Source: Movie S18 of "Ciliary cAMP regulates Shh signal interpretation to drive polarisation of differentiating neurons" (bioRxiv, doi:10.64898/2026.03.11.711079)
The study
The authors film newborn neurons in cultured slices of chick embryo spinal cord and test how the primary cilium, Shh signalling and ciliary cAMP relate to the actin cytoskeleton and axon formation.

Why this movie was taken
It is a control for chromophore-assisted light inactivation (CALI), in which green light excites Arl13b-SuperNova, a phototoxic red protein targeted to the cilium. This differentiating neuron carries F-Tractin-GFP (labels filamentous actin) and Neurog2 (promotes neuronal differentiation) but no Arl13b-SuperNova, and received the same green light (three cycles, 20 min in total). The opening frame, labelled "Pre-light irradiation", shows F-Tractin-GFP in green with a boxed area enlarged; magenta is presumably the red channel, with no SuperNova expressed. The last frame uses a blue-to-red colour scale, presumably F-Tractin-GFP intensity. Widefield z-stacks were taken every 5 min; the printed clock ends at 8:15, read as h:min. No scale bar is visible in the frames supplied.

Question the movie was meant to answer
Does green-light irradiation alone, without SuperNova, affect F-actin or the axon?

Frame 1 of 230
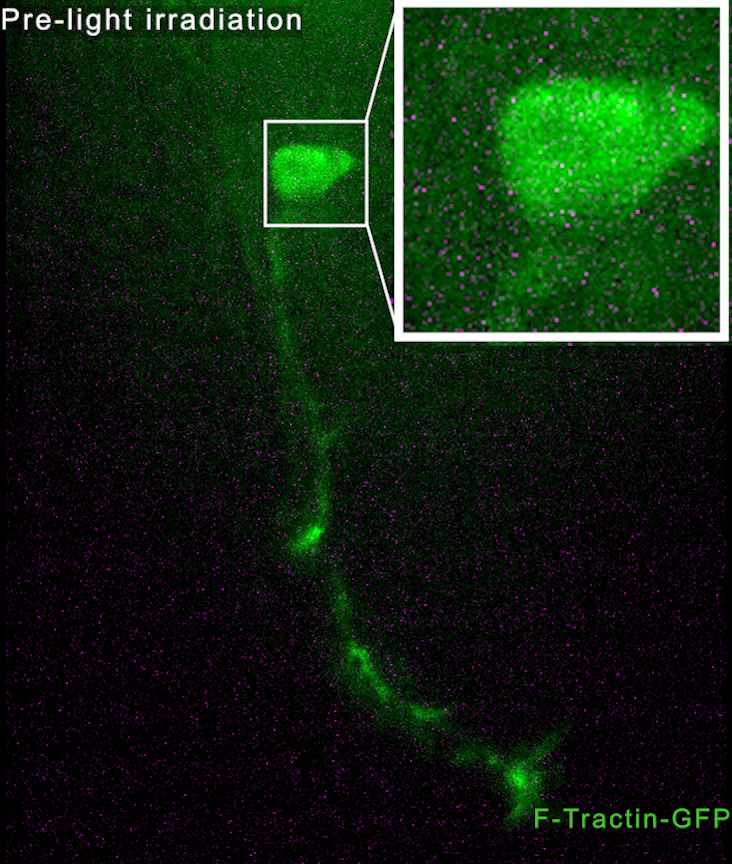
This newborn spinal cord neuron, pushed to differentiate by Neurog2, has already built an axon. It is polarised, with a compact, tapered cell body at one end and a long, curving axon that ends in a growth cone bearing finger-like projections. In growing axons generally, actin polymerises at the leading edge and flows rearward; coupling that flow to adhesions, while microtubules advance behind, pulls the tip forward. F-Tractin-GFP fits this picture here, concentrating at the growth cone and in patches along the distal axon, one of them on a short side protrusion, while the proximal shaft is faint. The strong signal in the cell body probably combines cortical actin, unbound reporter and the body's thickness, so it is not a direct measure of filament density.

The primary cilium, expected on the cell body, can gather Shh and cAMP signalling, and the study asks whether it influences actin and the axon. SuperNova would make reactive oxygen species at the cilium under green light. This cell lacks it, and the red channel shows only scattered noise, with no ciliary spot. Before irradiation, then, the axon is continuous enough to follow and its tip is actin-rich, which is the baseline for judging whether light alone disturbs either.

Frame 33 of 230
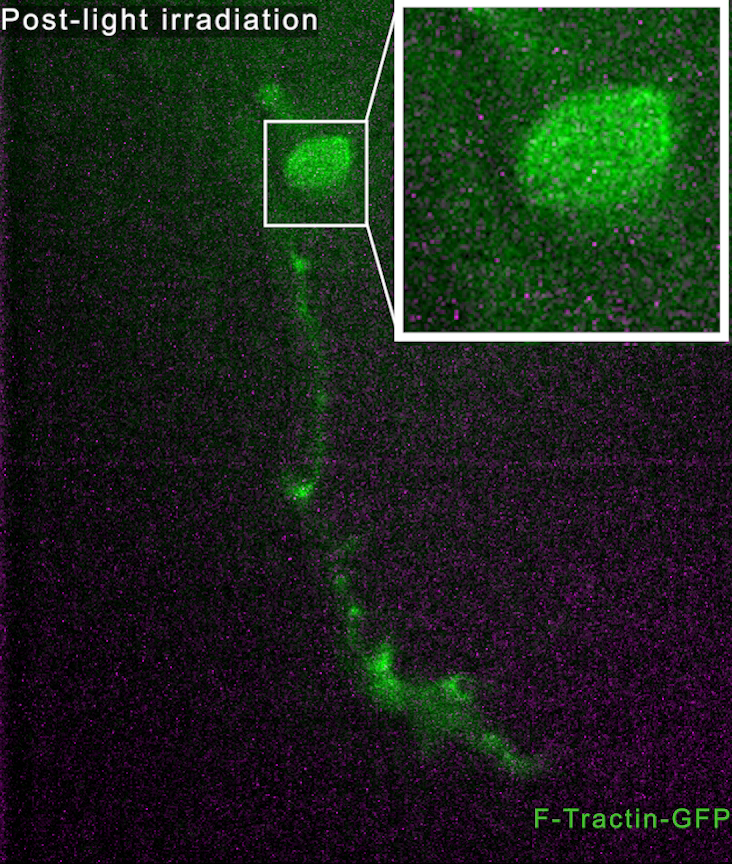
The neuron keeps its polarity and its axon through the irradiation, but it remodels actin along the way. F-Tractin-GFP can still be followed from near the cell body to almost the same distal end, so light alone has not collapsed the axon. The growth cone's splayed fingers have given way to a narrow, tapering tip, while just behind it the axon has widened into a sheet with bright actin-rich edges. Growth cones commonly switch between spread and slender forms as actin assembly and adhesion shift, so this is probably ordinary remodelling, although one post-light view cannot exclude mild light stress.

The shaft looks more beaded, and the cell body smaller and rounder, without its taper. Contraction, rotation or a focus change could each explain this, and the noisier image makes weak stretches look broken. A small labelled spot now lies beyond the cell body, away from the axon; whether it belongs to this neuron is unclear.

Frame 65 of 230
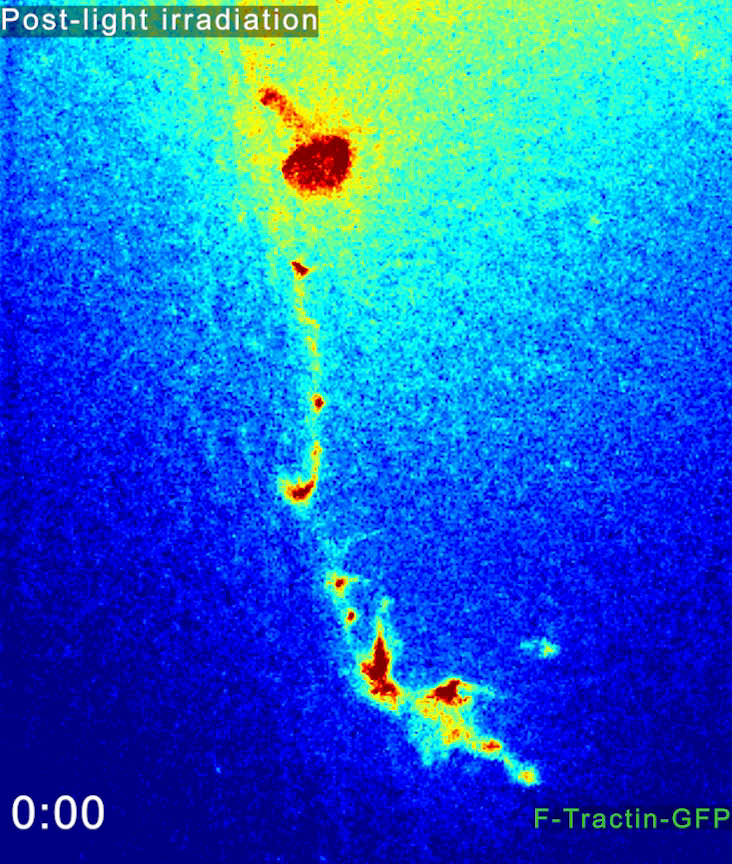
The neuron's axon persists with much the same course as the clock starts at 0:00, so the jump in apparent brightness reflects the intensity colour scale rather than a burst of actin assembly. The preceding view was essentially a held still, giving no evidence of growth or retraction.

F-Tractin-GFP now shows a faint shaft linking many of the beads, making these more likely local actin-rich patches than breaks in the axon, although the stretch beside the cell body remains hard to trace. Fine side projections, probably filopodia, arise from some patches. The distal sheet has strong signal at two spots and a weaker, ragged margin between and beyond them, consistent with uneven actin assembly.

The small spot noted earlier does appear to belong to this neuron: a short process connects it to the cell body, opposite the axon. It may be a remnant of the apical process, but that is a guess.

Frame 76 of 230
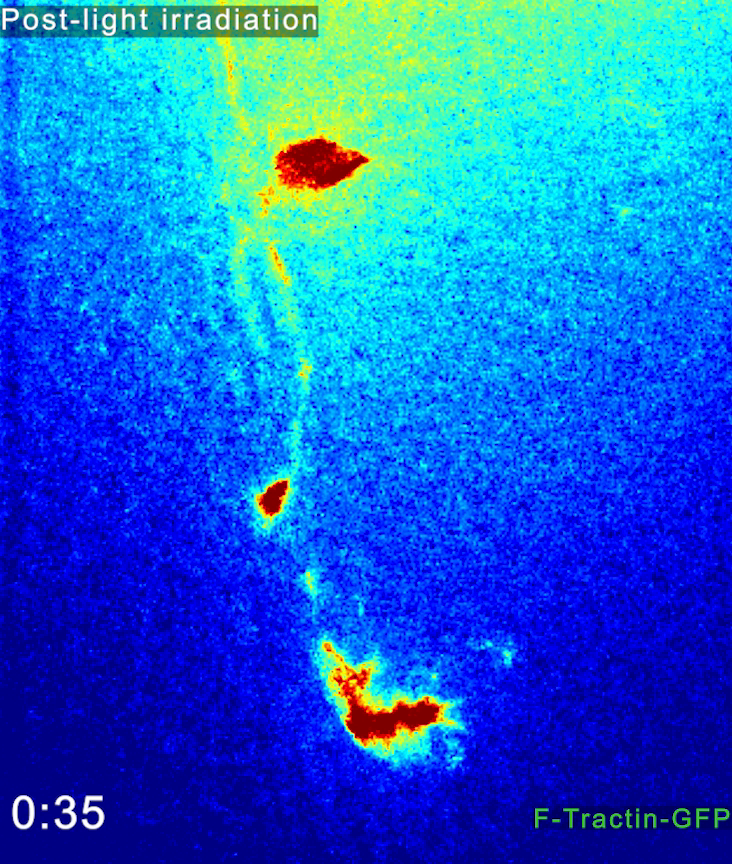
The neuron pulls in its slender axon tip and gathers the scattered actin behind it into one compact growth cone. F-Tractin-GFP still marks the narrow tip at 0:10; at 0:15 the tip has pulled partly back and long, thin processes, probably filopodia, reach well beyond it. By 0:20 they have shortened and the patches have merged into a broad, actin-rich mass. By 0:35 that mass is elongated, with a ragged, probably filopodial fringe at its distal margin. Myosin II contraction with weaker adhesion at the old tip could explain the withdrawal, and the fringe suggests that actin assembly continues. The colour scale saturates here, so total F-actin cannot be judged.

The shaft remains traceable and its mid-axon swelling persists, arguing against axon collapse, although a small light effect on the tip cannot be excluded.

The short process opposite the axon changes too. By 0:05 its labelled end lies nearer the cell body but is separated from it by a gap; it dims, is still there at 0:15 and is gone by 0:20. Retraction, loss of a detached end or a focus change all fit.

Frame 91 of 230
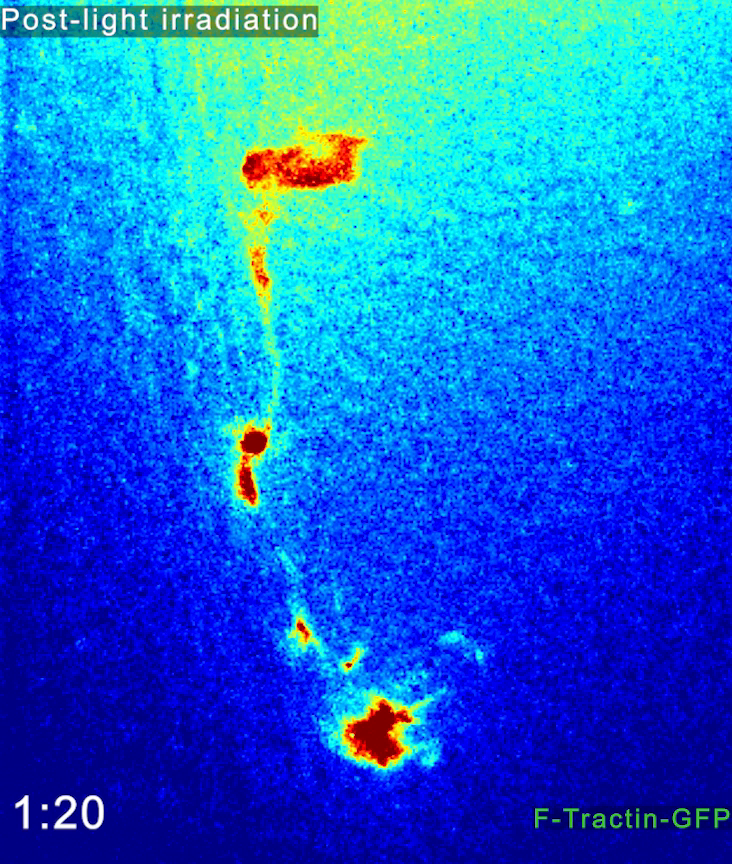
The neuron keeps its growth cone in nearly the same place while repeatedly rearranging the actin inside it. F-Tractin-GFP's sideways arm is drawn in by 0:50. The growth cone then broadens with short spikes, holds two actin-rich patches joined by a weaker rim at 1:05-1:10, and is compact again by 1:20, leaving small patches on the axon behind. Assembly and myosin-driven contraction are probably alternating without enough adhesion for net advance.

The mid-axon swelling elongates and divides into two actin-rich patches, the nearer one shifting toward the cell body. This could be backward transport or local assembly and disassembly.

The cell body extends toward the axon's base, where F-Tractin-GFP now marks a stronger, more continuous link, supporting the earlier view that this stretch was faint rather than broken. The proximal shaft also straightens, perhaps under tension, although focus may contribute. An hour after the clock starts, light alone has stopped neither actin turnover nor axon maintenance.

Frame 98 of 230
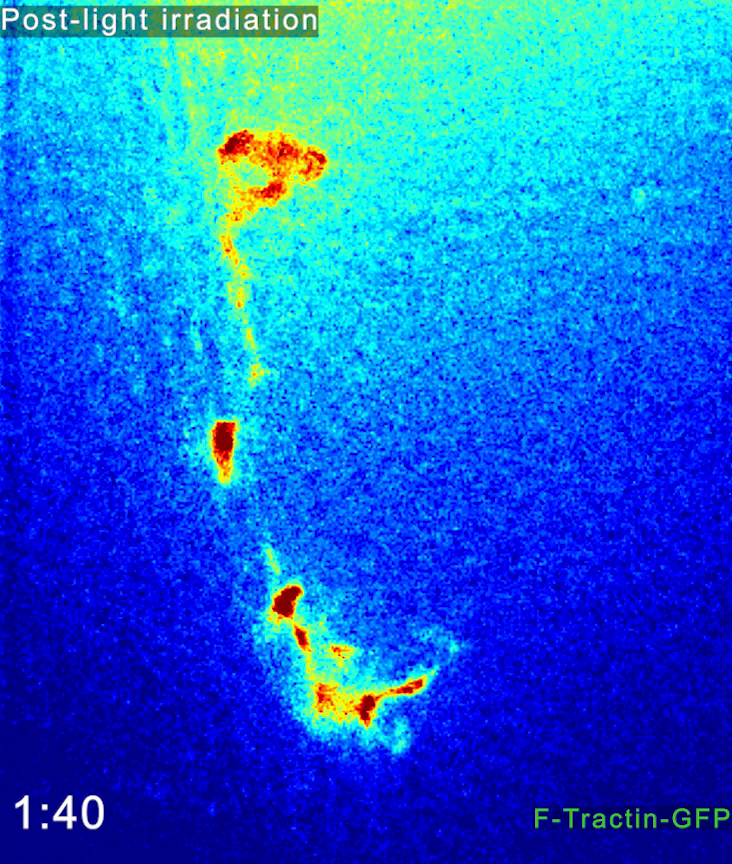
The neuron opens out its compact growth cone and redistributes actin through the distal axon. F-Tractin-GFP spreads at 1:25 into a thin, probably lamellar veil on the side facing the axon. A weak patch on the axon just behind strengthens from 1:30 and is joined to the growth cone by an actin-rich strand at 1:35. By 1:40 the dense core has thinned to a few spots and a narrow arm reaches sideways. Rearward actin movement could feed the axonal patch, but local assembly there, with disassembly in the core, fits as well. The arm may be a new exploratory process; one time point cannot show that it will last.

The two mid-axon patches rejoin into one, so their earlier separation was a transient rearrangement.

The cell body bends into an arch, and by 1:40 its labelled rim surrounds a dimmer centre and runs into the axon base. This probably reflects cortical actin around the nucleus, although rotation or focus could contribute.

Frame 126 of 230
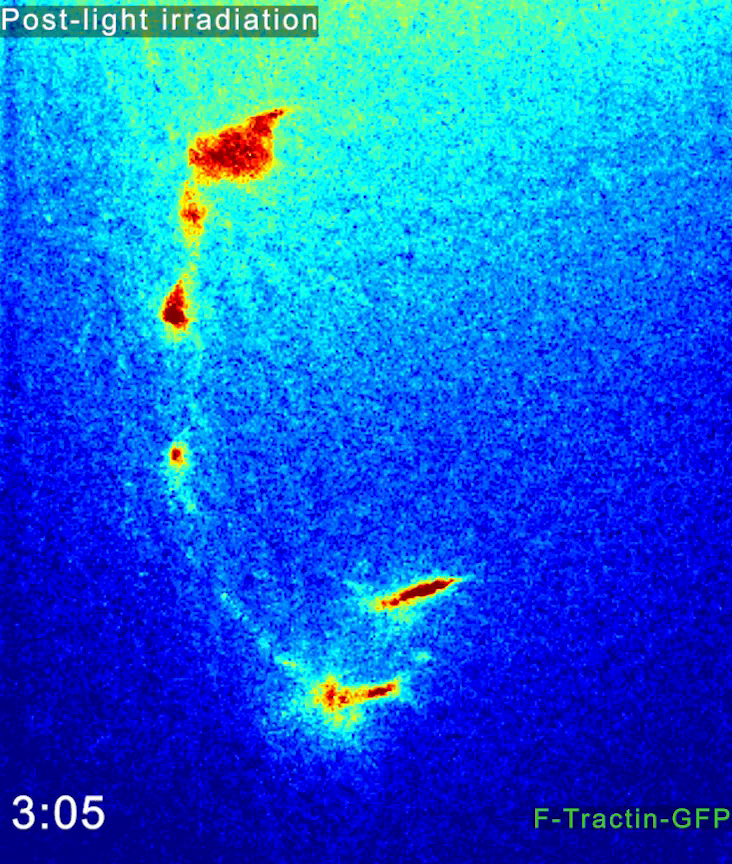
The neuron divides its growth cone into two actin-rich domains, probably the start of axon branching. F-Tractin-GFP first spreads through a broad, spiky growth cone at 1:55-2:05, taking in the patch that lay just behind it. By 2:20 a new lobe extends from the side facing the cell body, rather than from the earlier sideways arm. At 2:35 this lobe is a compact, spiked mass separate from the original one, and by 3:05 both have narrowed into roughly parallel bars, perhaps bundled filaments. Growth cones often branch this way, when adhesion holds two active edges and the region between them thins. The link to the new lobe is too faint at 3:05 to confirm a stable branch.

The mid-axon swelling splits and rejoins again, then shrinks, while a new patch strengthens nearer the cell body by 3:05. Redistribution or local assembly could explain this. The cell body keeps reshaping, and the axon remains traceable, so three hours on, light alone has not blocked protrusion.

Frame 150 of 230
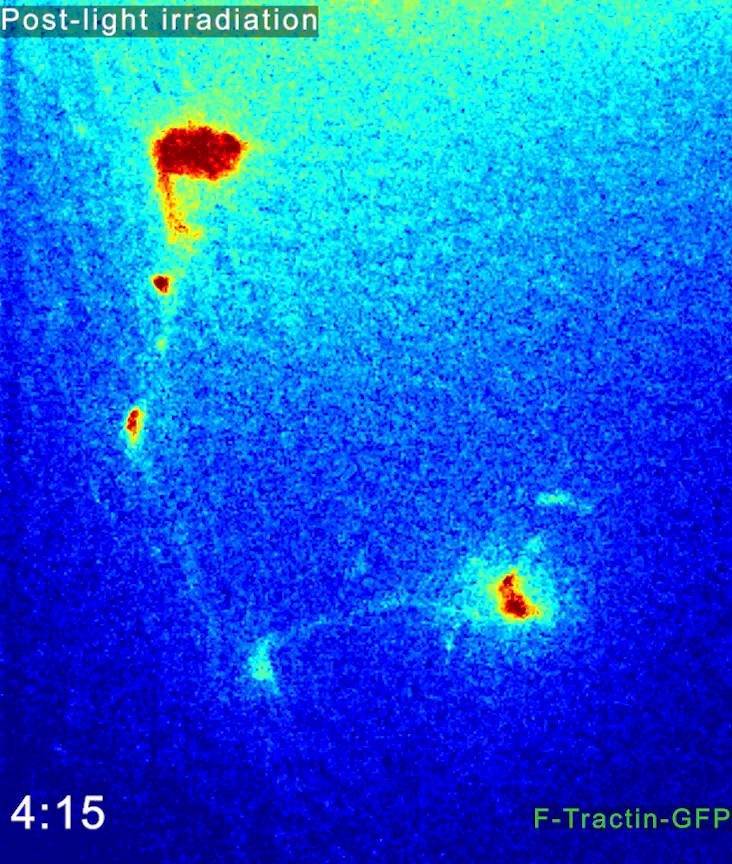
The neuron resolves its split growth cone by keeping the new branch and withdrawing the old tip, so the axon effectively turns. F-Tractin-GFP at 3:20 reveals the previously uncertain link between the new lobe and the axon, confirming a true fork. The original tip shrinks from a ragged mass to a small bead on a thin stalk by 3:50, then to a stub by 4:05, leaving only a weak patch at the bend at 4:15. The new growth cone meanwhile advances by about one and a half cell-body widths, with an actin-rich core and a diffuse, spiky margin. Better adhesion or guidance cues may favour it, while contraction and weak adhesion remove its rival.

Actin patches appear transiently on the axon near the fork, at the fork and along the new branch. They could be forward-moving actin waves or separate local assembly.

Near the cell body, the axon base becomes broader and more continuous. Four hours on, light alone has prevented neither branch choice nor axon advance.

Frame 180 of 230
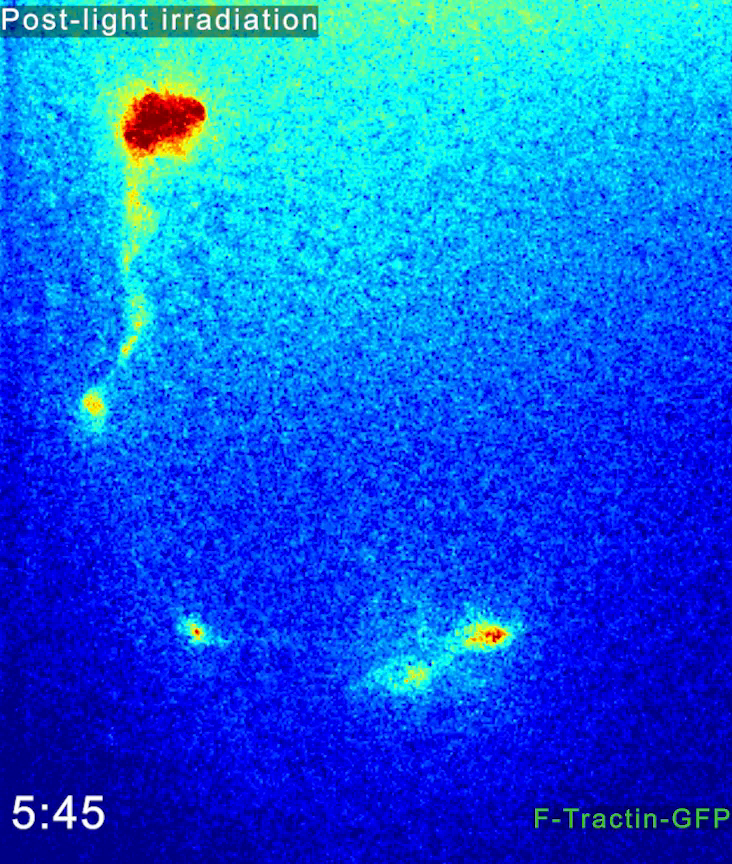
The neuron first carries its redirected growth cone a little further, then loses part of that gain while rearranging its actin. The weak remnant of the old tip at the bend is drawn into the shaft by 4:45, and F-Tractin-GFP traces a straighter link to the growth cone, probably because tension takes up slack. Allowing for the shift shared by cell body and axon, the cone gains roughly half a cell-body width by 5:00. It drops back at 5:10 and only partly recovers, so adhesion at the advanced position was probably weak.

The cone forms a narrow, spiked bar at 4:45, rounds up by 5:00, separates into several patches at 5:10-5:15 and regathers by 5:25. After loosening at 5:40 it holds a dense tip at 5:45, joined to a diffuse lobe behind and to one side. That lobe may be new protrusion, but a second fork is unproven.

An actin patch on the proximal axon fades by 4:45, is back at 5:15 and fades again by 5:45, favouring local assembly and disassembly over steady transport. The distal shaft grows hard to trace, but faint reporter or focus could explain this; nothing shows a break. The cell body and mid-axon swelling shift together, probably through tissue drift.

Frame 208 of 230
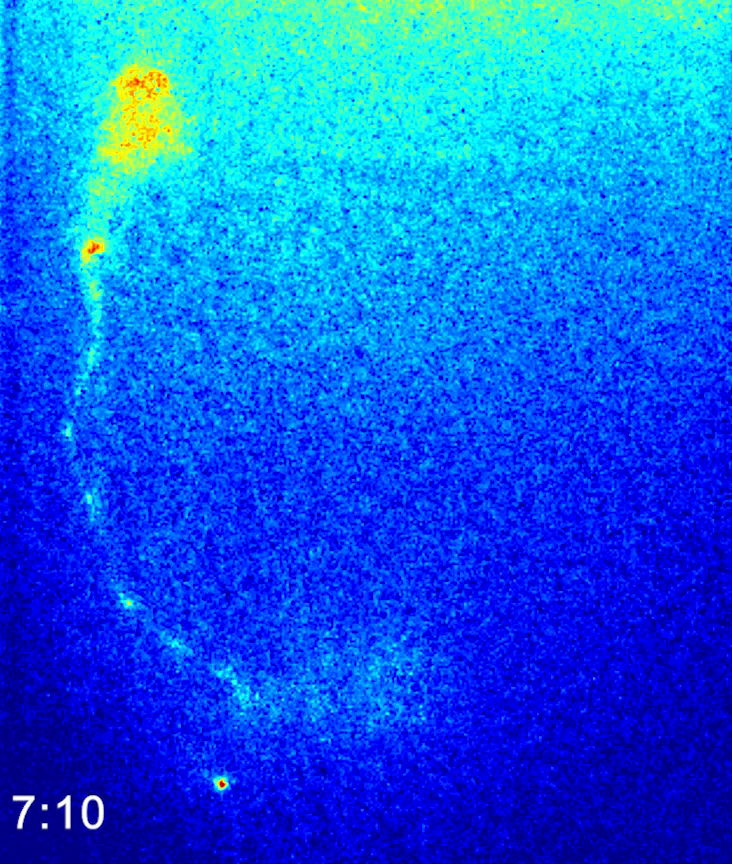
The neuron gathers its growth cone and edges it forward, then withdraws it as the dense actin core disperses. The side lobe is drawn in by 6:00, so it was not a lasting second fork, and the cone forms a compact F-Tractin-GFP bar through 6:15. From 6:25 that core weakens and broadens, yet it keeps moving outward until about 6:40. It then falls back, and by 7:10 only a faint haze remains, more than a cell-body width nearer the bend. Filament disassembly with loss of adhesion could produce this. The cell body dims over the same period while the surrounding tissue does not, so bleaching or focus probably adds to the fading, but neither readily explains the retreat.

The mid-axon swelling peaks at 6:10, then gives way to smaller actin patches, some nearer the cell body. New beads outline the distal shaft by 7:10, supporting the view that it was faint rather than broken. The cell body lengthens into the axon base.

A small labelled spot beyond the axon appears by 6:30 with a short strand behind it, but no complete link to the axon is visible. Seven hours on, the axon persists; this late withdrawal cannot by itself be assigned to light.

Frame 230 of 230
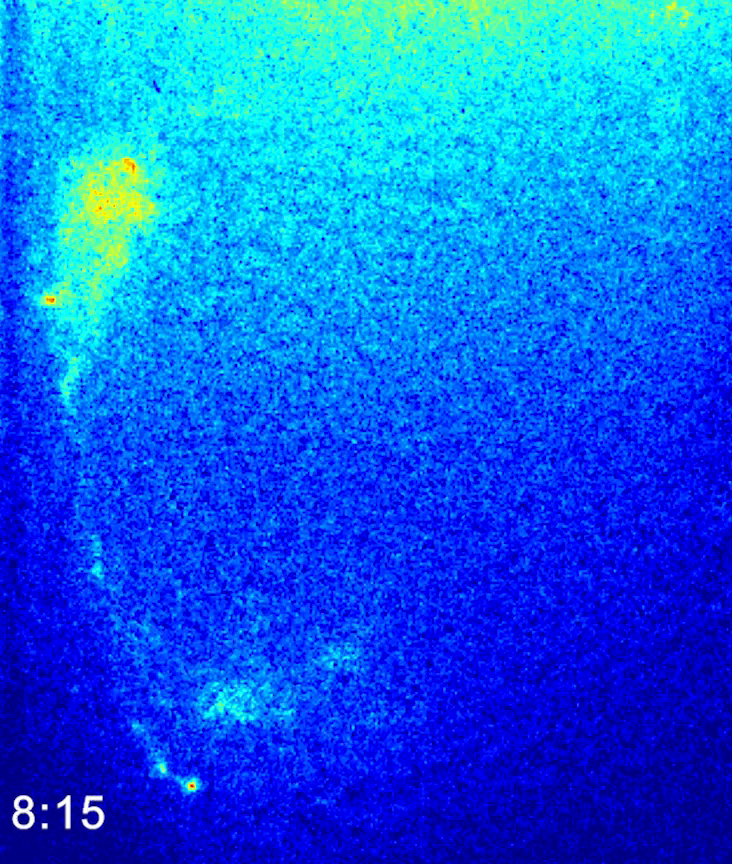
The neuron finishes pulling its growth cone back to the bend in its axon, where actin briefly condenses before protruding again. F-Tractin-GFP haze moves inward through 7:30 and forms one dense core at 7:35, about three cell-body widths behind the cone's position at 6:40. The core has already spread by 7:40. A looser margin then extends about one cell-body width, outlining a loop around a dim centre at 8:00-8:05, before two weak patches remain at 8:15. Actin assembly and contraction probably still alternate, so protrusion resumes, but the lost length is not regained.

The cell body moves toward the growth cone, mainly after 7:40, and its base broadens into the proximal axon. The distal tip barely shifts meanwhile, so whole-field drift cannot explain this; somal translocation is possible, but local tissue movement fits too.

The isolated spot now appears to belong to a fine process: beads reach back from it at 7:15-7:30, and a short strand points toward the axon from 7:55. A side branch is possible, though its junction is unresolved and another neuron's process also fits.

Over eight hours, this neuron keeps an axon and dynamic actin after green light alone. That supports the control, but the late loss of length and the single cell leave subtle light effects open.

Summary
A newborn neuron steers its axon by assembling actin at the growth cone, coupling it to adhesions and withdrawing unsupported protrusions. F-Tractin-GFP follows this from the spread, fingered growth cone present before irradiation. After light, a narrow tip withdraws by 0:20 and its actin gathers into one compact growth cone by 0:35, which opens again by 1:40. A new lobe emerges at 2:15-2:20, becomes one arm of a clear fork at 3:20 and survives while the old tip withdraws by 4:15, so the axon turns. The redirected growth cone advances until about 5:00, drops back, and edges forward again until about 6:40. It then withdraws about three cell-body widths to the bend, where actin condenses only briefly at 7:35. A weak, looped protrusion follows at 8:00-8:05, and two faint patches remain at 8:15. Actin patches along the shaft repeatedly appear, split and fade, and the cell body shifts toward the growth cone after 7:40. Assembly and myosin-driven contraction probably alternate throughout. The cilium is not labelled, so its role is not tested here.

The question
Partly. Green light alone did not collapse this axon or stop actin remodelling. The axon persists from before irradiation (frame 1) through 0:35 and 1:40 (frames 76 and 98), and frames 110 to 165 show a new branch forming and advancing for hours. The growth cone narrows across irradiation and withdraws soon after, but the unirradiated neuron of Movie S17 also thins and loses its actin-rich tip within its first hour, then advances, so this need not be light damage. The late withdrawal (6:40-7:35, frames 198 to 216) is harder to judge: light stress or normal behaviour could cause it. The cell body loses label too while the tissue background stays steady, so bleaching or focus loss probably contributes to the dimming. Duration also matters. In the SuperNova neuron of Movie S19 the axon is still traceable past 10 h and is reduced to a stub only by about 12:30, so a record ending at 8:15 cannot exclude equally slow decline. The changed, saturated intensity scale prevents F-actin measurement, and one cell per condition cannot settle the comparison.

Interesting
1. The axon turns by forking and removing its original tip (2:15–4:15). The sequence is clear; its cause is not. Unequal adhesion or guidance could select the winner. Imaging microtubules and adhesions in both arms, and locally inhibiting myosin II, would test this.

2. A mid-axon swelling divides and rejoins (0:50–1:40), moves about one cell-body width closer to the cell body between 2:30 and 3:45, and peaks again at 6:10. Actin waves in cultured neurons travel from the neurite base to the tip [PMC5741660], so this direction argues against a simple wave. Renewed local assembly, a would-be branch point or shortening of the shaft fit better. I am moderately confident the changes are real, less so of their origin. Faster imaging with a membrane or volume marker, plus photoactivatable actin, would separate assembly from transport and thickness.

3. The cell body shifts toward the growth cone after 7:40, following the growth cone's withdrawal, while the distal tip barely moves. This could be somal translocation, but confidence is low because local tissue movement also fits. Labelling the nucleus and neighbouring cells, then inhibiting myosin II or dynein, would test it.

